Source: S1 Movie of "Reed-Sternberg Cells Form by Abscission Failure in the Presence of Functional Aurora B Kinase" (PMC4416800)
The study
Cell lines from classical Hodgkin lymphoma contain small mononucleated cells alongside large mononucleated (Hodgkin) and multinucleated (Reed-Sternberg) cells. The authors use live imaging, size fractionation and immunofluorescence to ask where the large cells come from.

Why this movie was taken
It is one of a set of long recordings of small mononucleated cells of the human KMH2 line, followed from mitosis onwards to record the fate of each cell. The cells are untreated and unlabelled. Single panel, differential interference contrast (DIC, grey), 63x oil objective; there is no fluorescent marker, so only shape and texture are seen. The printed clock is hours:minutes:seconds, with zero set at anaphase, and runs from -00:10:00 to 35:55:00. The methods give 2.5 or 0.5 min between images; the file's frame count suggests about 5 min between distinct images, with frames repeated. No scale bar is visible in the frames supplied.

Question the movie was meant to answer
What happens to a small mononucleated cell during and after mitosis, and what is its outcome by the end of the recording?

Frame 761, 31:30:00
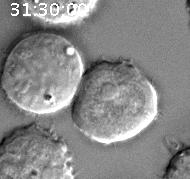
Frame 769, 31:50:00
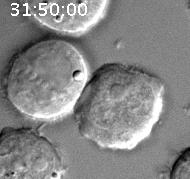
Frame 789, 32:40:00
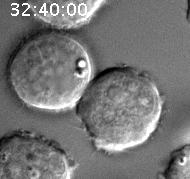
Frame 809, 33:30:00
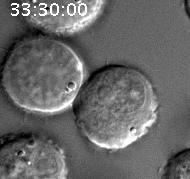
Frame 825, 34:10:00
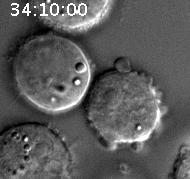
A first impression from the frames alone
Chromosome-like bars lie on one side of a round clear zone, as in a one-sided or monopolar spindle. Seen: at 31:30, 31:50, 32:50 and 33:20 short bars or bands lie mostly on the side away from the sister. At 31:50 they border a smooth round zone facing her. The mother's plate had smooth cytoplasm on both sides. Established: failed centrosome separation gives a monoaster with chromosomes around one pole, which keeps the checkpoint active. Inference: a monopolar or badly unbalanced spindle would explain both the lasting one-sidedness and the missing plate. Rotation or an off-centre focal plane could mimic it.

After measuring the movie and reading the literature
Lopsided chromosomes in a cell stuck in mitosis
One daughter of a dividing Hodgkin lymphoma cell rounds up for what looks like its own division, stays rounded for about seven hours without dividing, and for part of that time shows rod-like, probably chromosomal, texture mainly on one side of a smooth zone, but unstained images cannot show whether its spindle has only one pole.

The test that would decide this, counting spindle poles, cannot be run on unlabelled single-plane images, and the substitutes I tried could not tell one pole from two.

What is seen: the upper daughter passes through interphase, then between 28:40 and 29:00 loses its nuclear outline and rounds up. It is still undivided at 35:55. The first reader noticed, in the middle of this period, short bars on one side of a round clear zone and suggested a monopolar spindle.

The one-sided pattern is real. With droplets masked, fine texture is displaced beyond a random-texture limit in 14 of 23 frames of the window, pointing consistently to the lower left (R=0.79). The same cell in interphase exceeds it in 1 of 25 frames and its interphase sister in 3 of 27. Frames 769, 801 and 805 are clearest by eye.

Several results go against the monopolar reading. The mother's normal metaphase, with an off-centre plate, gives a larger displacement (0.158, 2 of 2 frames). Nine of 23 window frames are within noise. The side changes, lying on the sister's side around 749-757, and directions are less consistent before and after the window. A plate score is high at several earlier frames, such as 715 and 721, as in S5 metaphase, so a band or plate may have formed; yet that score misses the mother's visible plate, so it cannot settle the matter.

The pattern recurs in both daughters in S4, which enter the next mitosis and are undivided two to three hours later when the movie ends. It is weak in the arrested, dying cell of S3. Thus 3 of 4 long-rounded cells show it, in 2 movies; S2 and S5 cannot test it.

The best-supported account is a long prometaphase-like state with chromosomes off-centre around a turning spindle. That the bars are chromosomes is inferred from the mother's plate and anaphase. A tilted or incompletely aligned bipolar spindle is the likelier geometry; PMC8394630 describes both monopolar and tilted bipolar forms in stained cells. The paper's 62% prometaphases against 11.1% metaphases make misalignment ordinary in this line. Light stress is a possible cause but untested.

The paper shows the final frame in Fig 1A within its class of successful divisions and does not mention the later arrest. What remains new is only the description of undivided, one-sided second mitoses in three selected cells; the mechanism is unknown.

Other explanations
Rivals A-C concern spindle geometry; D concerns cause and can combine with them; E-F deny the phenomenon. The figures therefore do not sum to 100%.
A. True monopolar spindle (about 20%). For: one smooth zone bordered by bars at 769 and 801-805; radial rods round one clear area in S4. S1 Fig C shows a radial, single-aster-like prometaphase, but in HDLM2, and it may be a pole-on view. Against: the mother's normal plate scores as one-sided, the side moves, and plate scores are high early.
B. Bipolar spindle, tilted or off-centre, with late or incomplete alignment (about 45%). For: bands or arcs at 711, 731 and 753, plate scores of 2.1-2.8 at 709-729, the mother's dipole, Fig 2C. Against: one-sidedness recurs for hours and no plate is held in view.
C. Multipolar or collapsing spindle (about 15%). For: chromosomally unstable line, changing pattern, double plate in a large cell in Fig 2F. Against: no direct sign of extra poles.
D. Light- or culture-induced delay as cause (about 40%). For: light delays alignment and centrosome separation in PMC10620154; the S1 and S4 cells are second mitoses after more than a day of imaging. Against: that study used strong fluorescence excitation and saw delay, not a 7 h arrest; no dose control here.
E. Bars not chromosomes, or a dying interphase cell (about 10%). For: shrinkage and fading texture after about 34:00. Against: abrupt nuclear loss and rounding, as in the S4 daughters.
F. Noise or DIC shading alone (about 10%). For: 9 of 23 frames below limit; shear fixed in direction. Against: interphase controls, and change of side.

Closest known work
PMC4416800 (source, opened) is nearest: same cells and frames, mostly prometaphase fixed figures and a mono-oriented chromosome; it does not describe this arrest, its one-sidedness or monopolarity.
PMC10620154 (opened, passages): light prolongs mitosis and delays alignment and centrosome separation in RPE1; same class of delay, different cells, fluorescence light, milder.
PMC8394630 (opened, passages): ATAT1 loss gives prolonged prometaphase-like arrest and monopolar spindles in LLCPK1 cells, and notes pole pairs in different planes (tilted bipolar); same rivals as here, but stained.
PMC2719800 (multipolar spindles in unstable cancer cells) and PMC7060529 (Eg5 inhibition in spermatocytes): abstracts only, not opened.
What is left as new: only the description that three daughter cells in two movies of this line show an undivided, one-sided, prometaphase-like state. My searches on Hodgkin lines found no report of it, which is weak evidence of absence.

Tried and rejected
Fixed polarity away from the sister: rejected, the side moves. Dipole, plate score and half-cell ratio as tests for one pole: rejected, the mother's metaphase is not separated and interphase cells overlap. Absence of a plate throughout: not supported, plate scores are high at several frames before the window. A 0.8-radius mask: replaced by 0.7 because of rim bias. Splicing or repeated kept frames in 661-867: not found. S2 as bipolar control: its opening frames show no clear plate.

